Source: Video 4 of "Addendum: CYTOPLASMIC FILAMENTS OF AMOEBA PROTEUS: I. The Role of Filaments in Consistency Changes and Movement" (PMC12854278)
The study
The authors break open cold Amoeba proteus, remove large pieces of plasma membrane by centrifugation, and study the remaining cell-free cytoplasm (Extract 1, which contains mitochondria and other small organelles) by light and electron microscopy, to ask how cytoplasm and its filaments relate to streaming.

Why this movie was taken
It records a late stage of Extract 1 sealed under a coverslip with 2 mM ATP and warmed to 22°C. There are no intact cells and no fluorescent markers; it is grey-scale phase contrast, filmed on 16-mm film at 30 frames per second and played in real time. A text card opens the file. Scene 1 (23 s, 100x objective, frame width about 24 µm, approximate) shows part of a large ring of extract whose center is outside the field to the right. Scene 2 (15 s) is at lower magnification; its scale is not known here. Time since warming is not stated. Many frames in the file are repeats.

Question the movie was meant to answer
How is the extract organized at this late stage, and do the material and its particles move, and if so, how?

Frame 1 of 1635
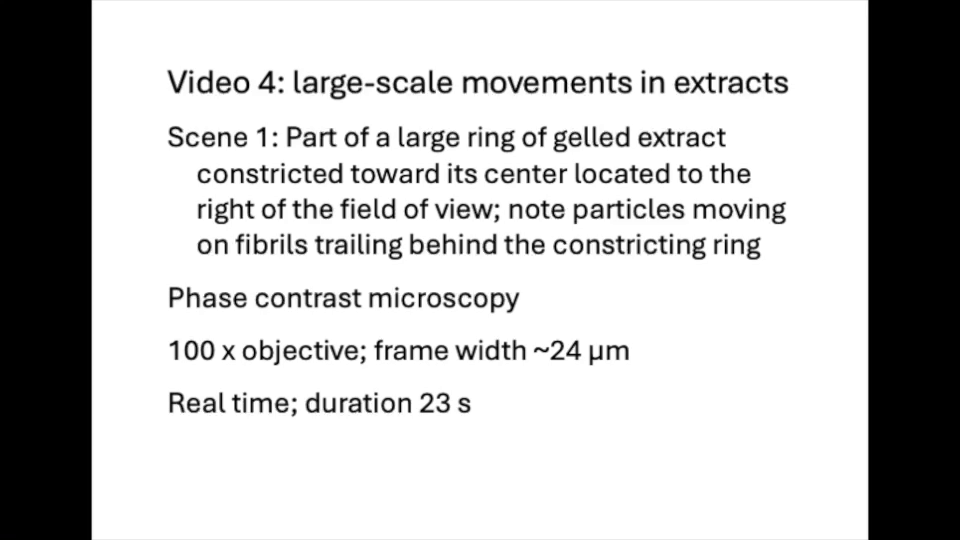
The system is Amoeba proteus cytoplasm working without its cell: with much of the plasma membrane spun away, what remains is a concentrate of cytoplasmic proteins, filaments, mitochondria and other small organelles. In the living amoeba, a stiff, gelled outer cytoplasm surrounds a fluid stream that carries organelles into advancing pseudopods. From other work, actin filaments give the gel its stiffness, and myosin, using ATP and regulated by calcium, pulls on them to contract it. Cold keeps the extract quiet; warming to 22°C with 2 mM ATP should let filaments assemble and motors work. Any directed movement would then have to come from the cytoplasm itself, since no intact cell is present to squeeze or steer it.

This opening frame is only a text card, so it shows no extract and gives no evidence yet of its state. The card says the extract has gelled into a large ring that constricts toward a center outside the field, with particles moving on fibrils trailing behind it. That is the authors' description, to be tested against the film. The useful distinction will be whether particles are carried along with a shortening network, travel along fibrils independently, or merely jiggle by Brownian motion.

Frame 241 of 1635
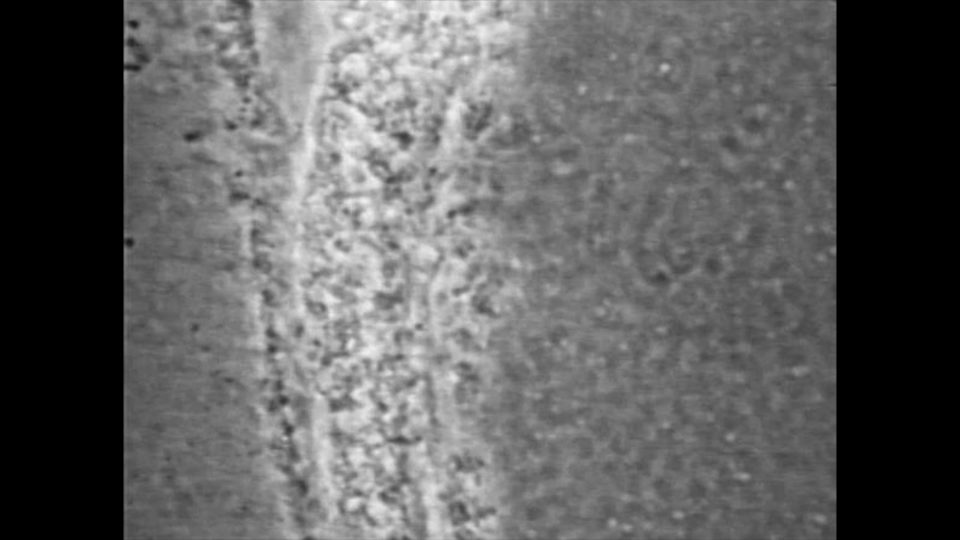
The extract has sorted itself into a dense, organelle-packed band with sparser material on either side, as expected if a filament gel has drawn together and carried its trapped contents with it. This first view of the ring shows a band roughly 8 µm wide, crowded with granules that are probably mitochondria and small vesicles. Long strands run mostly along the band, around the ring rather than toward its center. That alignment would suit tension along the circumference, and the strands are probably bundled actin filaments, though phase contrast cannot identify them and some of their brightness may be halo.

Toward the center, the material is more uniform and finely granular. On the outer, trailing side, only scattered dark particles remain beyond a thin, granule-lined edge, with faint streaks pointing toward the band that may be fibrils or film texture. A single view shows organization, not movement, so constriction and particle transport remain untested.

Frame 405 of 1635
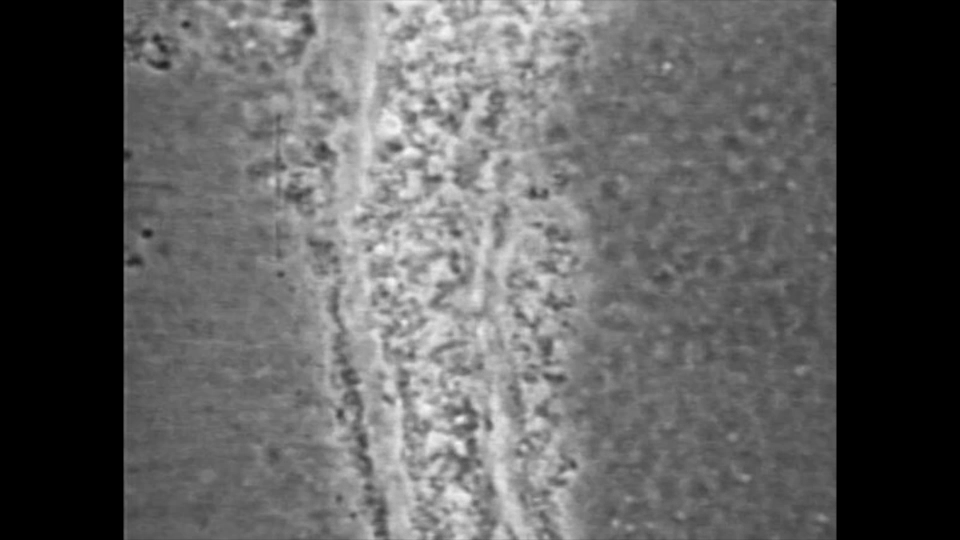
The gel is now contracting toward the ring's center. The dense band and its strands advance together by about 2.0 to 2.4 µm, a little less (1.8 µm) near one end of the visible arc, without an obvious burst or stall. If the file runs at 30 frames per second, that is 0.33 to 0.45 µm/s. Stage drift cannot explain this shift, because the fine spots on the center side stay nearly in place while the band moves over them.

The band's width and its granule-lined trailing edge hold their form, and many neighbouring granules can be followed across the interval at the band's pace. Mitochondria and vesicles therefore seem mostly carried by a coherent network. ATP-driven myosin pulling on actin, with tension around the ring, is the likely motor, but it is not identified here.

Behind the band, particles do not share one motion. One far out creeps inward less than 1 µm. Another, starting about 5 µm behind the edge, covers about 3.3 µm and gains on the band, averaging 0.6 µm/s and briefly reaching about 1 µm/s, along a slightly oblique, fairly straight path. Towing at the band's speed cannot give that, so a shortening fibril, a motor along one, or local flow must add to it.

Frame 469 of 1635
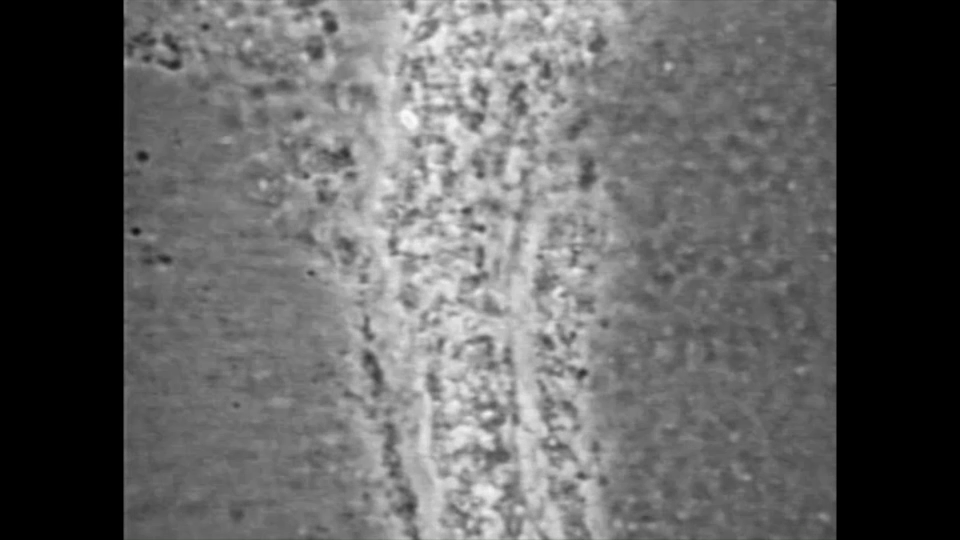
The contracting gel keeps advancing toward the center, by about 0.7 to 0.9 µm, or 0.4 µm/s at 30 frames per second, and its granules keep their neighbors. Behind it, some particles now clearly move on their own. A dark particle about 6 µm behind the edge, which had been creeping inward, runs about 0.8 µm outward, against the gel, in about a second, then turns back inward. Over the same second a neighbor about 1 µm away moves inward at about 0.5 µm/s. Both paths are nearly straight and parallel to faint streaks pointing at the band.

Neither towing by the ring nor one shared fluid flow can send such close neighbors in opposite directions, and Brownian motion would not give such smooth paths. Motors carrying them along fibrils, or a fibril recoiling, would fit; the motor is not identified.

The network also remodels. A fork in the inner strand closes into a straighter line, and the granule-lined trailing edge breaks into separate clumps, though a focus change could exaggerate both. The patch of granules behind one part of the band slows from nearly the band's pace to about 0.15 µm/s, so the gel is letting go of some of its load.

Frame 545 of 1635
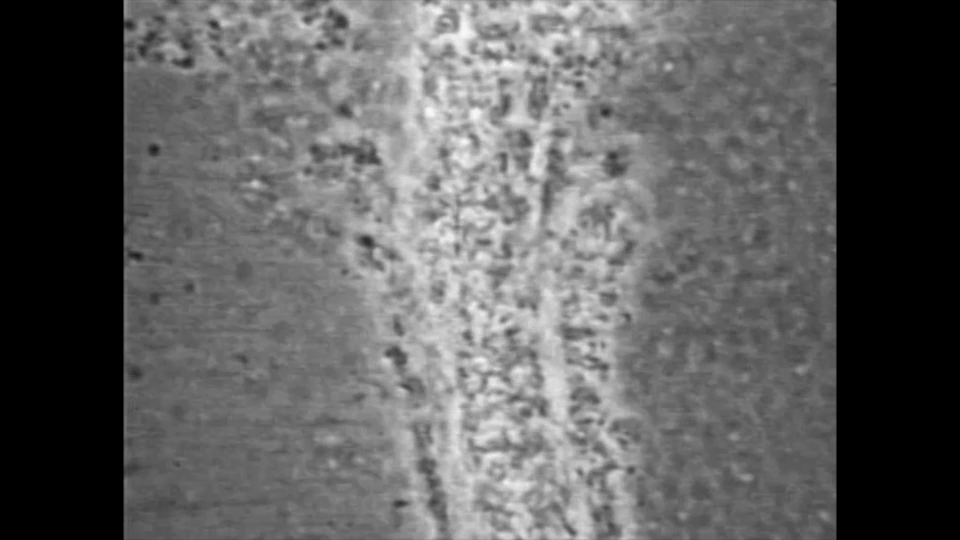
The gel keeps contracting toward the ring's center without a visible pause: the strands, the granules between them and the trailing clumps all advance about 0.8 to 1.0 µm in roughly 2.5 s, or 0.35 to 0.4 µm/s. The fixed spots on the center side stay put, so this is still real movement.

Behind the band, movement is uneven in direction as well as speed. A dark organelle cluster close to the band nearly matches it, and an isolated particle about 8 µm farther out covers only about half a micrometre, while granules of the patch behind the band have almost stopped. The particle that had been moving inward far behind the edge now reverses and travels about 0.9 µm outward, along nearly the same line. Inward fluid drag or a tether to the gel cannot push a particle away from the ring. Movement along a fibril, by a motor or by recoil, fits better; the streaks that could be those fibrils remain faint.

The inner strand now appears as two offset segments with a gap between, so the continuous line I described earlier did not last. A bundle may have slipped or parted under load, or moved out of focus.

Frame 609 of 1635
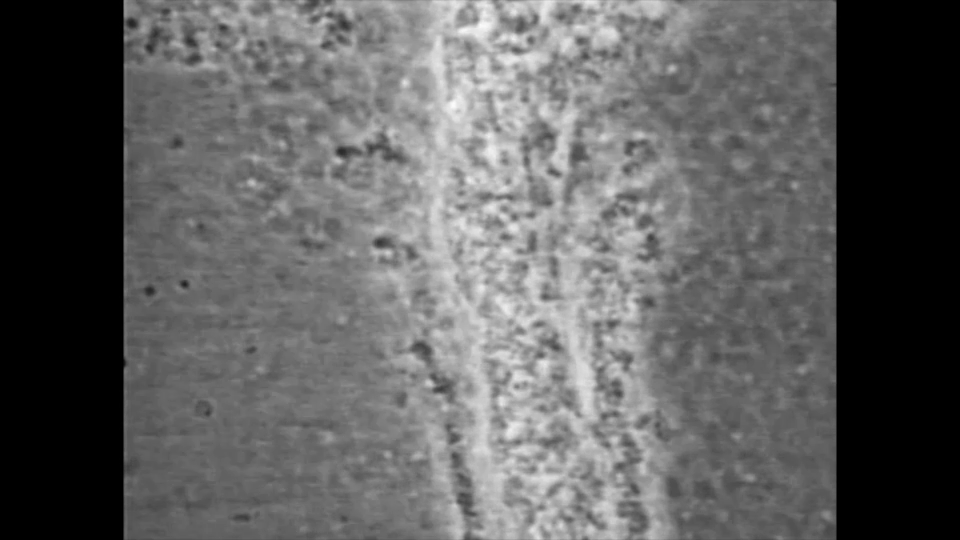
The band and its trailing clumps advance steadily toward the center by about 0.7 to 0.8 µm in roughly 2.1 s, still a little under 0.4 µm/s. An isolated particle some 9 µm behind the outer strand advances about 0.7 µm along a fairly direct path. Two particles at a similar distance hardly move, and the one that had reversed keeps going outward until it leaves the field.

Such uneven motion fits particles held to, or moving on, different trailing fibrils. Depth alone could make some particles slower than others, because fluid moves slowest beside the glass and several particles fade or sharpen here, but it would not send one the opposite way.

Within the band, the outer strand becomes a sharper, more continuous line while the inner one stays broken and shifts its tilt. Bundles may be realigning under tension, though refocusing could contribute. Band width scarcely changes, so this gel is mainly moving inward rather than compacting across its width.

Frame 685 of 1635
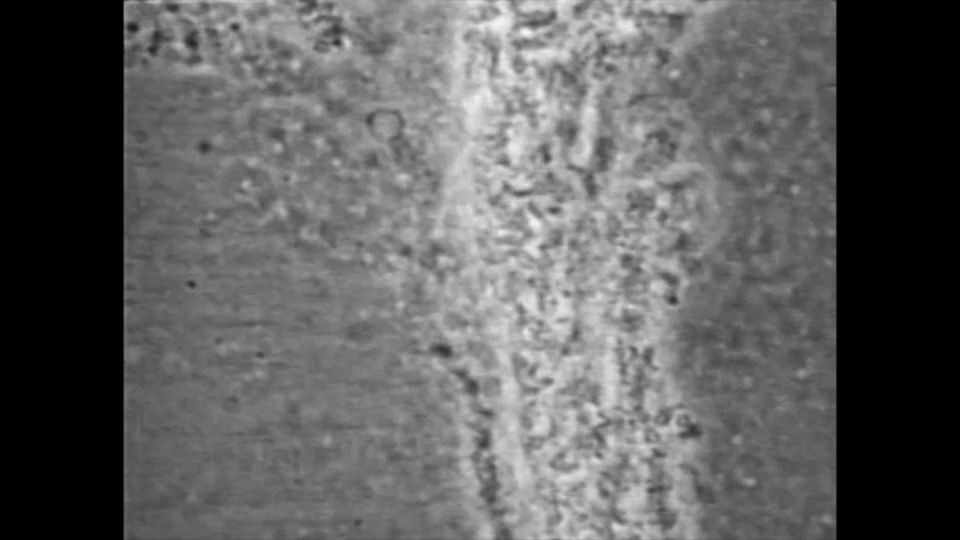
The gel keeps drawing inward while the material behind it moves in several ways at once. The trailing granule clumps and strands advance about 0.7 to 1 µm in roughly 2.5 s, or 0.3 to 0.4 µm/s, so the motor, presumably ATP-driven actomyosin, shows no clear loss of speed.

Two isolated bodies several micrometres behind the band advance about 1 µm, essentially keeping pace. Between one of them and the band, a round vesicle about 1 µm wide comes into view and stays nearly still. Of two neighbouring dark particles far out, one creeps inward by about 0.3 µm while the other travels about 0.9 µm outward, smoothly at nearly 0.5 µm/s, and leaves the field. Inward drag or towing cannot explain that run, and it is too smooth for Brownian motion; transport along a fibril by a motor, or a recoiling fibril, fits better. Bodies that keep pace are more likely tethered to the gel.

The outer strand, recently continuous, now loses its line midway, so that continuity was temporary. Bundles may be parting or shifting under tension, but focus also changes here.

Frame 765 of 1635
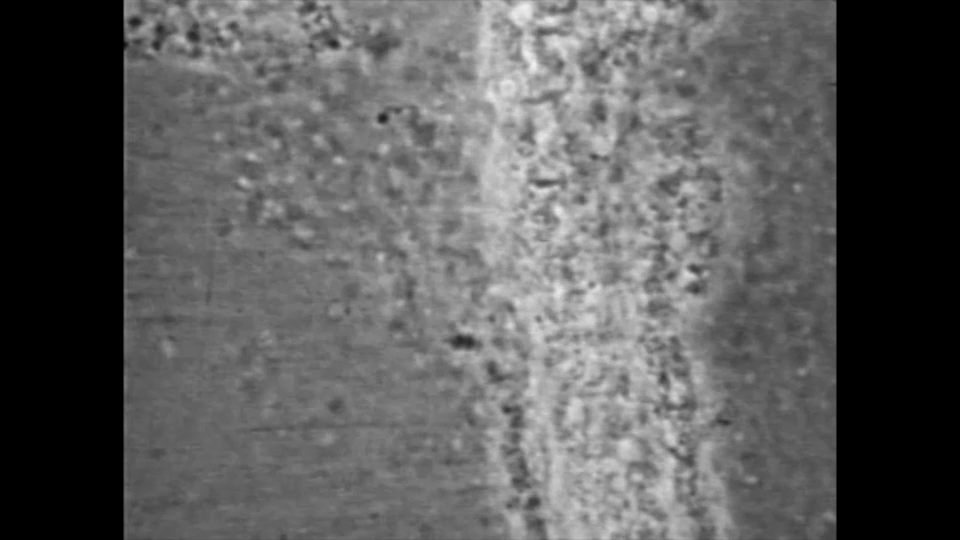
The gel ring keeps closing at much the same speed, carrying its granules with it: markers on both margins move about 0.75 to 1.0 µm in roughly 2.7 s, or 0.3 to 0.4 µm/s, and the band's width hardly changes. Markers also shift slightly along the band, so the pull is not purely radial.

Behind the band, fibrils now become visible as thin dark lines running toward it. Several stay in place for seconds, and their slight fanning toward the ring is hard to explain as film scratches. A dense stretch on one of them slides outward along the line by about 2 µm, at roughly 0.9 µm/s, against the gel. This suggests material moving on, or with, a fibril. A dark particle nearby, which had been creeping inward, turns and also moves outward about 0.5 µm. A larger body farther along does the opposite, advancing about 1.4 µm inward, faster than the band.

Other organelles are simply left behind: the granule-rich patch barely moves, and the round vesicle stays put while the band draws about 1 µm away. The vesicle's outline shrinks to a dark granule with a short arc, through a focus shift or a real shape change. The inner strand has faded, through remodelling or defocus.

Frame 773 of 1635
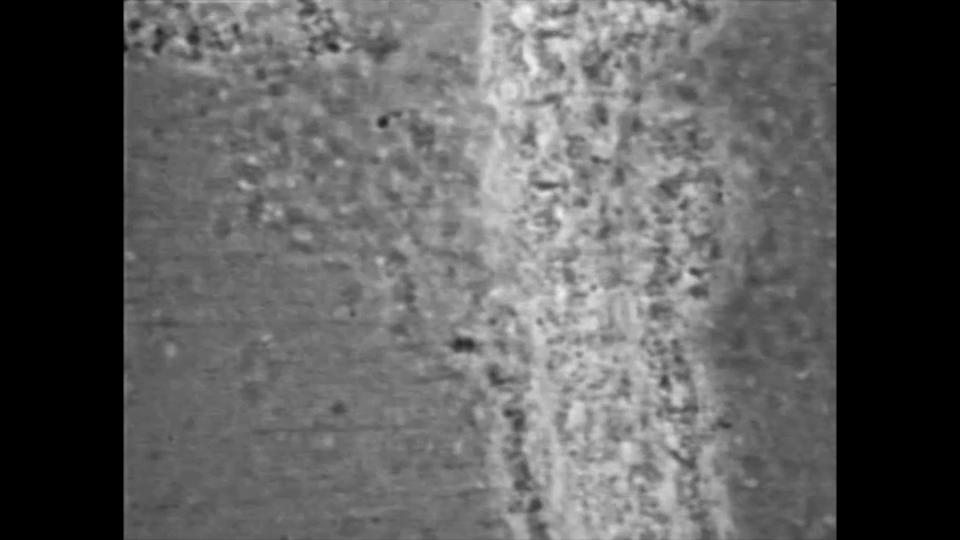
The gel shows no resolvable change in about a quarter of a second. At its recent speed the band should advance only about 0.1 µm, and granules on its inner margin shift by roughly that much while the dark clump at the trailing edge stays almost level. That is too little to show a change in pace. Most of the apparent movement is the whole film frame jumping, which shifts band, trailing organelles and fixed spots together, so it is not a contraction pulse. Granules inside the band keep their neighbours, consistent with mitochondria and vesicles held in a connected network.

The jump does help with the trailing lines. Several brief marks vanish, as film scratches would, but the long, faint lines pointing toward the band shift by the same amount as the granules and then return with them. They therefore belong to the recorded field, as fibrils would, probably actin bundles under tension, though phase contrast cannot identify them. The interval is too short to follow travel along them.

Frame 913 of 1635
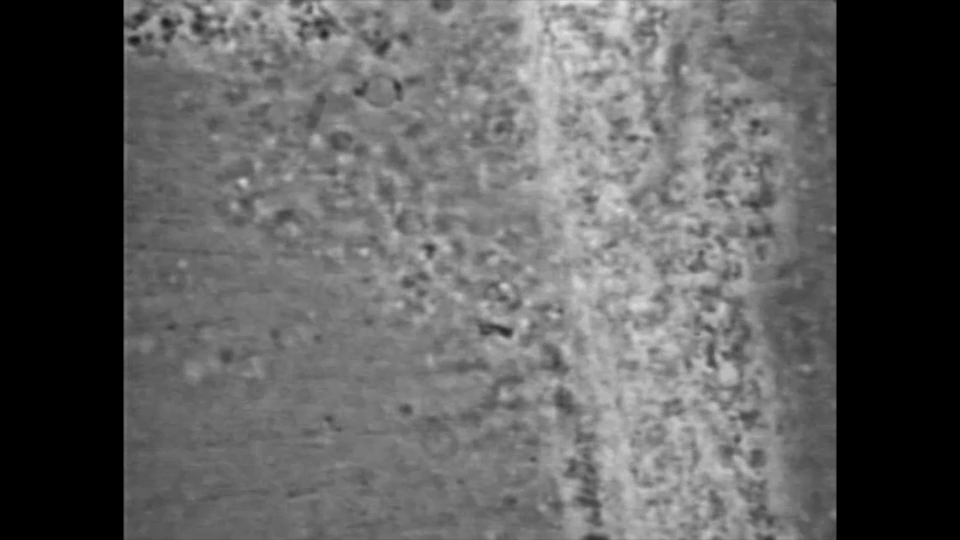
The gel keeps drawing inward at a steady pace while its connection to the material behind it stretches and, in places, gives way. Over about 4.7 s the trailing clumps advance roughly 1.5 to 1.7 µm, about 0.35 µm/s, with band width unchanged. A dark elongated body that sat beside the trailing edge moves only about 1.2 µm, partly along the ring, and falls behind among granules that barely move; it has probably lost its hold on the gel.

Two or more long fibrils now stand out behind the band, thin lines that converge slightly toward it and hold their places for seconds. Near one, a small dark particle runs about 0.9 µm outward, away from the ring, at roughly 0.8 µm/s. Another particle, about 5 µm behind the edge, moves nearly straight toward the band, first lagging at about 0.3 µm/s, then speeding up to about 0.7 µm/s while the band's pace holds. It travels parallel to a fibril about half a micrometre away. Passive towing explains neither; motor-driven travel along fibrils would explain both, though a shortening or recoiling fibril, or local flow, could account for one of them.

The round vesicle's full outline returns, so its earlier shrinking was probably a focus effect.

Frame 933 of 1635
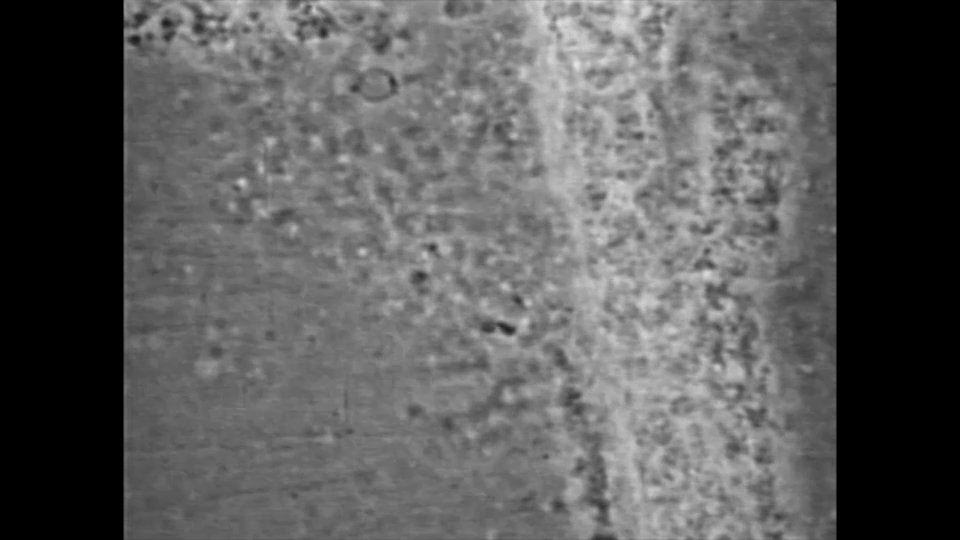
The gel keeps contracting inward without a pause. In about 0.7 s, the clumps on its trailing edge advance roughly 0.25 µm, still near 0.35 to 0.4 µm/s, and most granules in the band keep their neighbours, as expected if a connected network carries them.

The isolated particle that had accelerated about 5 µm behind the edge now advances about 0.3 µm, closer to the band's own pace. Its faster phase was therefore brief. A tether that shortened or recoiled could do this, and so could a short motor-driven run along a fibril, since such runs are often brief; local flow also remains possible. The dark elongated body beside the edge hardly advances, so it still looks uncoupled.

The round vesicle shifts about 0.3 µm outward, against the gel's motion. My suggestion that it might be stuck to the glass now looks less likely; it is probably free, moved by Brownian motion or a small backflow. Several granules sharpen or fade, which focus or depth could explain, so I read no remodelling into them.

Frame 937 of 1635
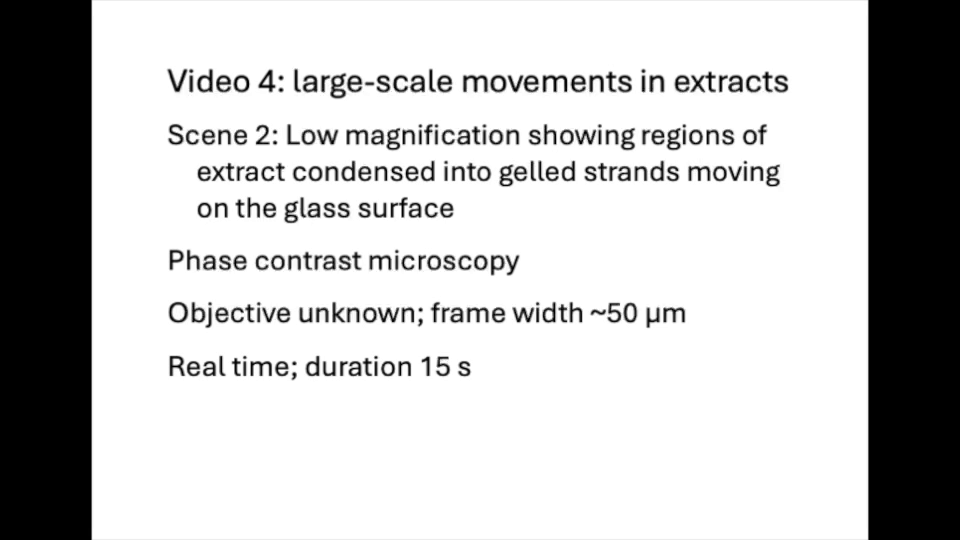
The extract itself is not visible here: a text card ends the ring sequence, so this is a cut, not a halt in contraction. Up to its last view, the gel was still advancing at about 0.35 µm/s with little change in width, carrying most of its granules as a connected network. Behind it, some organelles kept up, some were left in place, and a few ran outward along the direction of the trailing fibrils.

The card says the next scene shows extract condensed into gelled strands moving on the glass. It gives a field width of about 50 µm, roughly twice that of the first scene, so approximate distances and speeds can be estimated. An actomyosin gel could probably form such strands by pulling itself together and expelling fluid. The test is whether strands shorten between attachment points, slide as whole pieces, or drift with surrounding fluid. Shortening or bending against stationary neighbours would best indicate internally generated force.

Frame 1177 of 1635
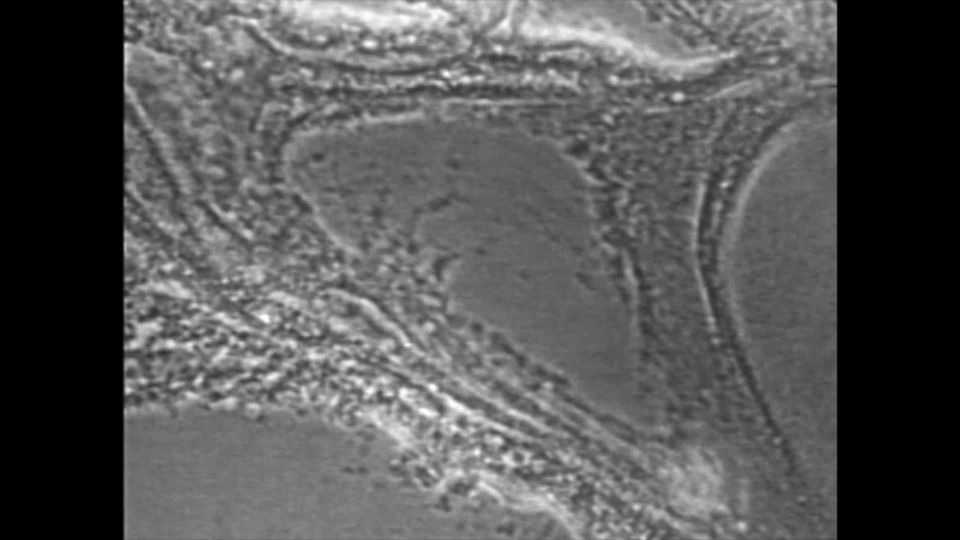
The extract has condensed into a connected network of thick gelled strands, leaving nearly empty, fluid-filled gaps between them. Granules, probably mitochondria and vesicles, are packed into the strands and almost absent from the gaps, as expected if a contracting gel gathers its trapped organelles and squeezes out fluid. At about 50 µm field width, the strands are roughly 7 to 12 µm across and the enclosed gap some 25 µm long.

Long fibrous lines run along each strand and converge where strands meet. The margin beside the right-hand gap curves smoothly inward, the shape of a sheet pulled taut between its junctions. Both suggest tension along aligned bundles, probably actomyosin, although phase halos sharpen these edges.

The central gap's margin is ragged in places, with a projecting flap and scattered granules, perhaps gel left behind or still stuck to the glass as the strands drew away. This first view shows organization only, so whether the strands shorten, slide or drift is still open.

